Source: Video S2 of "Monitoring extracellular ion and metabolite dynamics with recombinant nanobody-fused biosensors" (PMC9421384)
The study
The authors fuse fluorescent biosensors for potassium, pH or glucose to nanobodies, add the purified proteins to living cultured cells so that they attach to a target on the outer surface, and test them as reporters of the extracellular medium.

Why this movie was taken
It tests the pH sensor, SPOT-Nb-pH-Lemon, on HEK293 cells expressing a GPI-anchored SPOT-tag, the nanobody's target, on the plasma membrane. The sensor joins mTurquoise2 (cyan, pH-stable) to EYFP (yellow, pH-sensitive). Buffers of different pH are perfused over the cells; the label at top left gives the buffer pH. Single panel, widefield fluorescence, shown as a pseudo-coloured ratio of the two emissions: blue is the low end of the scale, red/white the high end. The caption and main text disagree on which end corresponds to acidic pH. The printed clock (min:s) runs from 00:00 to 12:55, about 5 s per frame. Scale bar 20 µm.

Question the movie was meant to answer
Does the ratio signal of the surface-bound sensor change when the buffer pH is changed, how quickly, and how uniformly across the cells?

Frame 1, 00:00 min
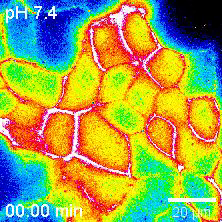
These are HEK293 cells in a packed epithelial-like cluster, displaying a SPOT-tag that a GPI lipid anchor holds in the outer leaflet of the plasma membrane. The added nanobody grips this tag, placing pH-Lemon in the medium just outside the cell. When protons bind EYFP's chromophore, its absorption and yellow emission fall, so it also accepts less energy from mTurquoise2, which is itself pH-stable. The emission ratio should therefore follow extracellular pH, and perfusing other buffers will test how fast and how evenly it does so.

At pH 7.4, the sensor is on the cell surface: the ratio is highest along cell outlines, especially where neighbours meet and two labelled membranes lie together, and lowest in cell-free areas. The intermediate values over cell bodies probably mix sensor on the upper and lower membranes with autofluorescence in this widefield view, so they need not report cytosolic pH. Some cells have strong rims and others almost none, most likely because they display different amounts of tag; a true ratio should cancel this, but background can dilute weakly labelled cells.

High membrane values at pH 7.4 suggest that the high end is the less acidic one, but only a buffer change can settle that.

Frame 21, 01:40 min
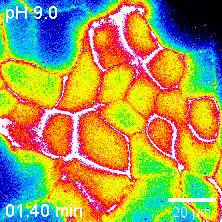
The surface sensor now reports alkalinisation of the medium: at pH 9.0, protons leave EYFP's chromophore, so it absorbs and emits better and accepts more energy from mTurquoise2. The ratio stayed steady at pH 7.4 and was still unchanged for about 10 s after the label switched to pH 9.0 at 01:05. It began to rise at 01:20, peaked around 01:30–01:35 and already reads slightly lower at 01:40. Deprotonation itself takes far less than a second, so the lag of about 15 s is probably buffer delivery. The high end is therefore the alkaline one, as suspected.

The rise is strongest at membranes and contacts of well-labelled cells. Their bands look broader because the area at the top of the scale nearly doubles; the cells keep their shape. Cell bodies rise slightly, probably through out-of-focus surface sensor, while cell-free areas hardly change. The modest overall step fits EYFP being largely deprotonated already at pH 7.4, though clipping hides the strongest membranes' true rise.

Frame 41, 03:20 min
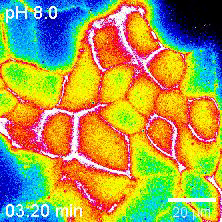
The surface sensor does not hold its alkaline level: within pH 9.0 the ratio sags after its peak, giving back roughly half of its rise in cell bodies by 02:40. It then climbs again once pH 8.0 buffer arrives. The label changes at 02:30, the ratio turns upward at 02:45, the usual 15 s later, and it is nearly level again from about 03:05. By 03:20 saturated contacts are broader than at 02:40, though cell bodies remain just below their peak.

This is the opposite of what simple titration predicts, since more protons should lower the ratio slightly. pH-Lemon coupled to cells by another linker had an apparent pKa near 7.1 (PMC8630794), so EYFP should stay mostly deprotonated at both pH values. All labelled cells sag and recover together without moving or losing sharpness, and the turn follows the buffer, so bleaching or focus drift is a poor explanation. The medium at the cells may have slipped back toward neutral during the pH 9.0 period, for instance through weak buffering or carbon dioxide uptake. A reversible loss of signal at alkaline pH, or buffers differing in chloride, which EYFP also senses (PMC4047046), are alternatives; nothing here separates them.

The cells keep their contacts and tolerate the alkaline medium without rounding up; one cell at the cluster's edge draws a corner into a small point, probably ordinary edge movement.

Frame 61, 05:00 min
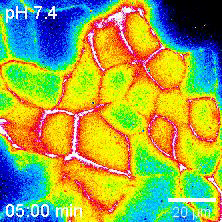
The surface-bound EYFP is regaining protons as the medium returns to pH 7.4, so it emits less and accepts less energy from mTurquoise2. The ratio held steady at pH 8.0 to the end of that period. The label reads pH 7.4 from 04:15; the fall begins weakly at 04:25, is steepest between 04:30 and 04:45, and has almost levelled off by 05:00. A plateau followed by a step fits reversible protonation; bleaching would give a steadier drift.

Labelled cells fall together: saturated bands thin at contacts, the drop-shaped cell's rim loses most of its saturation, and cell bodies decrease, probably through out-of-focus surface sensor. Contacts reach half of their fall within about 1 s of the average cell body, so at this sampling the narrow clefts show no clear delay in exchanging medium.

This step moves the ratio in the direction expected for added protons, unlike the 9.0 to 8.0 switch, and ends slightly below the first pH 7.4 level. The cells otherwise keep their arrangement, so shape change does not explain the fall.

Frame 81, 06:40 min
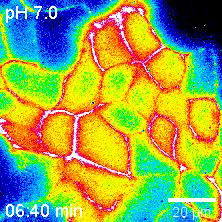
The surface-bound EYFP stays at its pH 7.4 protonation balance: the ratio at membranes, contacts and cell bodies is steady from 05:00 to 06:40. The previous fall had therefore essentially finished by 05:00, which favours reversible proton binding over continuing EYFP bleaching. Any acid the cells themselves release does not visibly lower the ratio, even in the clefts between neighbours, probably because flowing buffer sets the pH there.

At 06:40 the label reads pH 7.0 for the first time, but the sensor shows no response, since labelled contacts and rims look as before. Previous switches took about 10–15 s to show, so the acidic buffer has probably not yet replaced the medium around the cells. This is not evidence of insensitivity at pH 7.0.

The cells keep their contacts, with only slight edge movement, and no bright intracellular spots suggest bulk uptake of the sensor.

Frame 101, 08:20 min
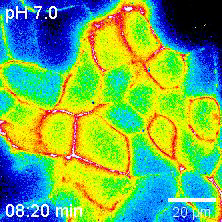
The surface-bound EYFP has taken up more protons as pH 7.0 buffer reaches the cells, so it emits less and accepts less energy from mTurquoise2. The sensor read almost its old level at 06:55, about 15 s after the label changed, had dropped clearly by 07:15, and stayed almost flat from about 07:30 to 08:20. The missing response at 06:40 was therefore delivery delay, as suspected, and the flat new plateau again argues against bleaching.

This 0.4-unit step moves the ratio nearly twice as far as the 0.6-unit step from 8.0 to 7.4, as expected where the titration curve steepens toward its midpoint, although clipping hid part of the earlier change. Strongly and weakly labelled cells fall together, and tight contacts lose most of their saturation with no visible lag behind free edges, so protons and buffer probably reach the clefts readily.

The dim surroundings also fall slightly. Faint borders there suggest that some of the areas I called cell-free hold weakly labelled cells, with stray light from neighbours probably contributing.

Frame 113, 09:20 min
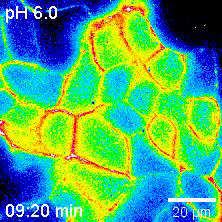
The surface-bound EYFP is now being protonated quickly as pH 6.0 buffer reaches the cells, so it emits less and accepts less energy from mTurquoise2. The ratio stays on its pH 7.0 plateau through 09:10, although the label already reads pH 6.0 at 09:00, dips slightly at 09:15 and falls clearly by 09:20. The wait of about 15 s matches the earlier switches and again fits buffer delivery.

Strongly and weakly labelled cells fall together, and contacts thin alongside free rims. A few junctions where several cells meet remain saturated, probably because they started highest, though slightly slower exchange in those clefts is possible. Cell bodies drop at the same time as rims, which favours out-of-focus surface sensor over slower cytosolic acidification.

The step from 7.0 to 6.0 should cross the middle of the sensor's curve: pH-Lemon coupled to cells by another linker had an apparent pKa near 7.1 (PMC8630794), so most EYFP may end up protonated and this fall is probably still under way. The cells keep their shapes and contacts.

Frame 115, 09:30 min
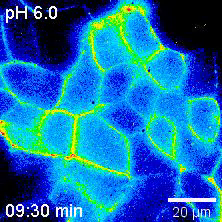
The surface-bound EYFP is taking up protons through the steep part of its titration curve, so the ratio falls much further than at any earlier switch. The drop is large and about equal at both 5 s steps, with no levelling off by 09:30, so the cells' surroundings are probably still acidifying toward pH 6.0. Proton binding itself is far faster, so the slope most likely tracks mixing of the new buffer.

Rims, contacts and cell bodies fall together in strongly and weakly labelled cells. The junctions that were still saturated at 09:20 now drop too, leaving only a few high pixels, so their delay came mainly from a higher starting ratio; slow exchange in the clefts looks less likely. Membranes stay above cell bodies throughout, so the sensor remains attached while its EYFP dims. The cells keep their outlines and contacts, ruling out shape change or detachment as the cause.

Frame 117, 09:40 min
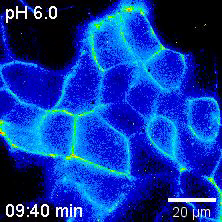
The surface-bound EYFP is still gaining protons, so it emits less and accepts less energy from mTurquoise2, but the fall is now slowing: the second 5 s step is only about half as large as the first. There is no plateau yet. The fall has run for about 25 s since its first trace at 09:15, far longer than proton binding needs, so the medium at the cells is probably in the last part of its mixing toward pH 6.0.

Strongly and weakly labelled cells fall together, and the drop-shaped cell's rim dims along its whole length, with no visible front crossing the cluster. The highest contacts and multicell junctions keep their rank while losing signal in step with free rims, which supports a higher starting ratio over trapped alkaline medium.

Membrane outlines now stand out as thin lines because the haze over cell bodies has fallen too. The sensor therefore remains attached. Some weakly labelled areas reach the bottom of the scale, so their further response may be hidden.

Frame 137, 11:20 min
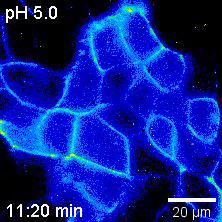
The surface-bound EYFP settles into its pH 6.0 protonation balance: the ratio drops a little further by 09:55, then stays nearly flat through 11:15. The fall therefore ended within about 40 s of its onset, which fits buffer mixing followed by equilibrium. Any later decline is slight, and residual mixing or bleaching could cause it. The plateaus so far fit an apparent midpoint near pH 6.5, so most EYFP is probably protonated now. Rims still stand above cell bodies, as expected if the sensor stays attached and a fraction of its EYFP remains deprotonated.

The label reads pH 5.0 from 11:15, but at 11:20 the drop-shaped cell and its neighbours look as they did before. Given the earlier delays of about 15 s, the new buffer has probably not reached the cells.

The weakly labelled borders in the cluster's centre fade mainly while the ratio is still falling, up to about 10:20, as their small signal approaches the floor. Contacts and junctions stay in place, so the cells show no rounding, detachment or clear junction movement in acid.

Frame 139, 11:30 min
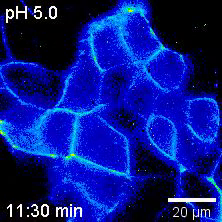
The surface-bound EYFP is starting to take up more protons as the first pH 5.0 buffer reaches the cells, so it emits less and accepts less energy from mTurquoise2. The ratio is unchanged at 11:25, then falls slightly but across the whole cluster by 11:30, again 15 s after the label changed. The flat reading at 11:20 was therefore probably delivery delay, as suspected.

Contacts between strongly labelled cells thin together with the free rims of the drop-shaped cell and its neighbours, and the haze over cell bodies falls too. A drop this widespread, with the cells keeping their outlines and contacts, fits a change in the shared medium better than cell movement or loss of focus.

With the midpoint near pH 6.5, the remaining deprotonated minority of EYFP should now be almost fully protonated, so most of this response is probably still to come. The oval cell's interior already nears the bottom of the scale, which may hide its further fall.

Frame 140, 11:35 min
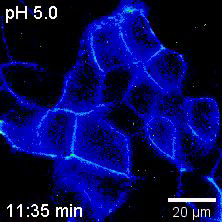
The surface-bound EYFP takes up many more protons in this single 5 s step, so it emits less and accepts less energy from mTurquoise2. The slight fall at 11:30 was therefore the leading edge of the pH 5.0 buffer, and the cells' surroundings are now probably acidifying steeply. Nothing yet shows whether the fall is ending.

Free rims, contacts and cell bodies drop together across the cluster, with no front visible at this sampling. The strongest contacts and the multicell junction keep their rank, while the oval cell's interior and part of its rim sink to the bottom of the scale, where further response is hidden.

Several contacts now read as thin lines in the same places, and faint borders stand out between the dark central cells. This is because the haze on either side has sunk to the floor; the membranes have not moved or gained signal. The persistent outlines show that sensor remains on the membrane.

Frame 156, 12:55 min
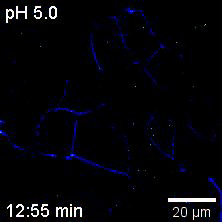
The surface-bound EYFP reaches its pH 5.0 protonation balance: most of it now carries a proton, emits little and accepts little energy from mTurquoise2. The ratio collapses between 11:35 and 11:50, within about 20 s of the first slight fall. Weaker rims, such as those of the drop-shaped and oval cells, then fade a little until about 12:15, and little changes to 12:55. Residual mixing or bleaching could explain that tail, though the bottom of the scale hides much of it.

The strongest contacts and the multicell junction stay faintly above the floor in their original places, so some sensor remains attached and those cells keep their contacts. The remainder is probably the last deprotonated EYFP plus mTurquoise2 bleed-through. Cell bodies sink along with the rims, supporting out-of-focus surface sensor as their source.

The timing is shared across the cluster but the values are not, so background probably still biases the ratio. The movie ends without a return to neutral, leaving recovery from strong acid, and sensor loss or uptake, untested.

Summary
HEK293 cells hold a GPI-anchored SPOT-tag on their outer membrane, where the nanobody attaches pH-Lemon. Protons reduce EYFP's absorption and emission, so EYFP also accepts less energy from pH-stable mTurquoise2. The ratio therefore follows the extracellular medium, and its high end is alkaline.

At pH 7.4 (00:00) cell outlines and contacts read highest. At pH 9.0 EYFP lost protons and the ratio rose from 01:20 to a peak near 01:35, then sagged until 02:40. It climbed again when pH 8.0 arrived, an unexpected direction, and levelled by about 03:05. It fell between 04:25 and 05:00 on return to 7.4, ending close to but slightly below its starting level. It stepped down at pH 7.0 between 06:55 and 07:20. At pH 6.0 it fell steeply from 09:15 to 09:40 and settled by about 09:55. At pH 5.0 it began falling at 11:30 and collapsed by 11:50. By 12:55 only the strongest contacts and a few rims remained faintly visible, so some sensor stayed attached. The cells largely kept their arrangement, so the sensor's chemistry rather than shape change best explains the acid steps.

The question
Yes: the surface sensor responds to buffer pH, most strongly between 7.0 and 5.0 (frames 09:20, 11:20 and 12:55). The plateaus fit an apparent midpoint of roughly pH 6.3–6.6, below the 7.1 reported for pH-Lemon coupled to cells by another linker (PMC8630794); clipping and background make this approximate. It does not separate pH 9.0 from 8.0. Speed is only partly answered. Every response begins about 10–15 s after the label changes, then takes about 15–40 s. This constant lag probably reflects buffer delivery, so the sensor's own speed is untested.

Timing is uniform: contacts and cell bodies reach half-response within about 1 s of each other, with no front across the cluster. Ratio values are not uniform, probably through uneven labelling and background. Clipping hides alkaline and strongly acidic responses. The return to 7.4 (00:00 versus 05:00) supports near-complete reversibility after alkaline buffer; recovery from acid was not shown.

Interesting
1. Contacts respond in step with free edges, including the fall from 09:20 to 09:40. Protons and buffer probably enter the clefts readily, as I would expect if these cells lack tight epithelial seals. I am moderately sure, because 5 s frames and slow mixing could hide delays. Test with rapid perfusion and confocal imaging, comparing an epithelium with tight junctions.

2. Adjacent cells differ greatly in signal, even at 00:00. They probably display different amounts of tag, with background biasing the ratio of weak cells; local pH differences are less likely, since differences persist in every buffer. I am fairly sure. Test by staining the tag, subtracting background and calibrating each cell.

3. The sag at pH 9.0 and recovery at pH 8.0 occur in all labelled cells without drift or blur, and recovery is against bleaching. Local pH may have slipped toward neutral; reversible alkaline loss of signal or a chloride difference, which EYFP senses (PMC4047046), could also do it. I am unsure. Test by measuring outflow pH and repeating with strongly buffered, chloride-matched solutions.

4. No bright internal spots suggest bulk sensor uptake, as when pH-Lemon was coupled to cells from outside; pH-Lemon expressed with a GPI anchor instead accumulated in vesicles (PMC8630794). Acidic endosomes could quench EYFP and hide uptake, so I am unsure. Test by following directly excited mTurquoise2 after stripping surface sensor, and by neutralising endosomes with bafilomycin.

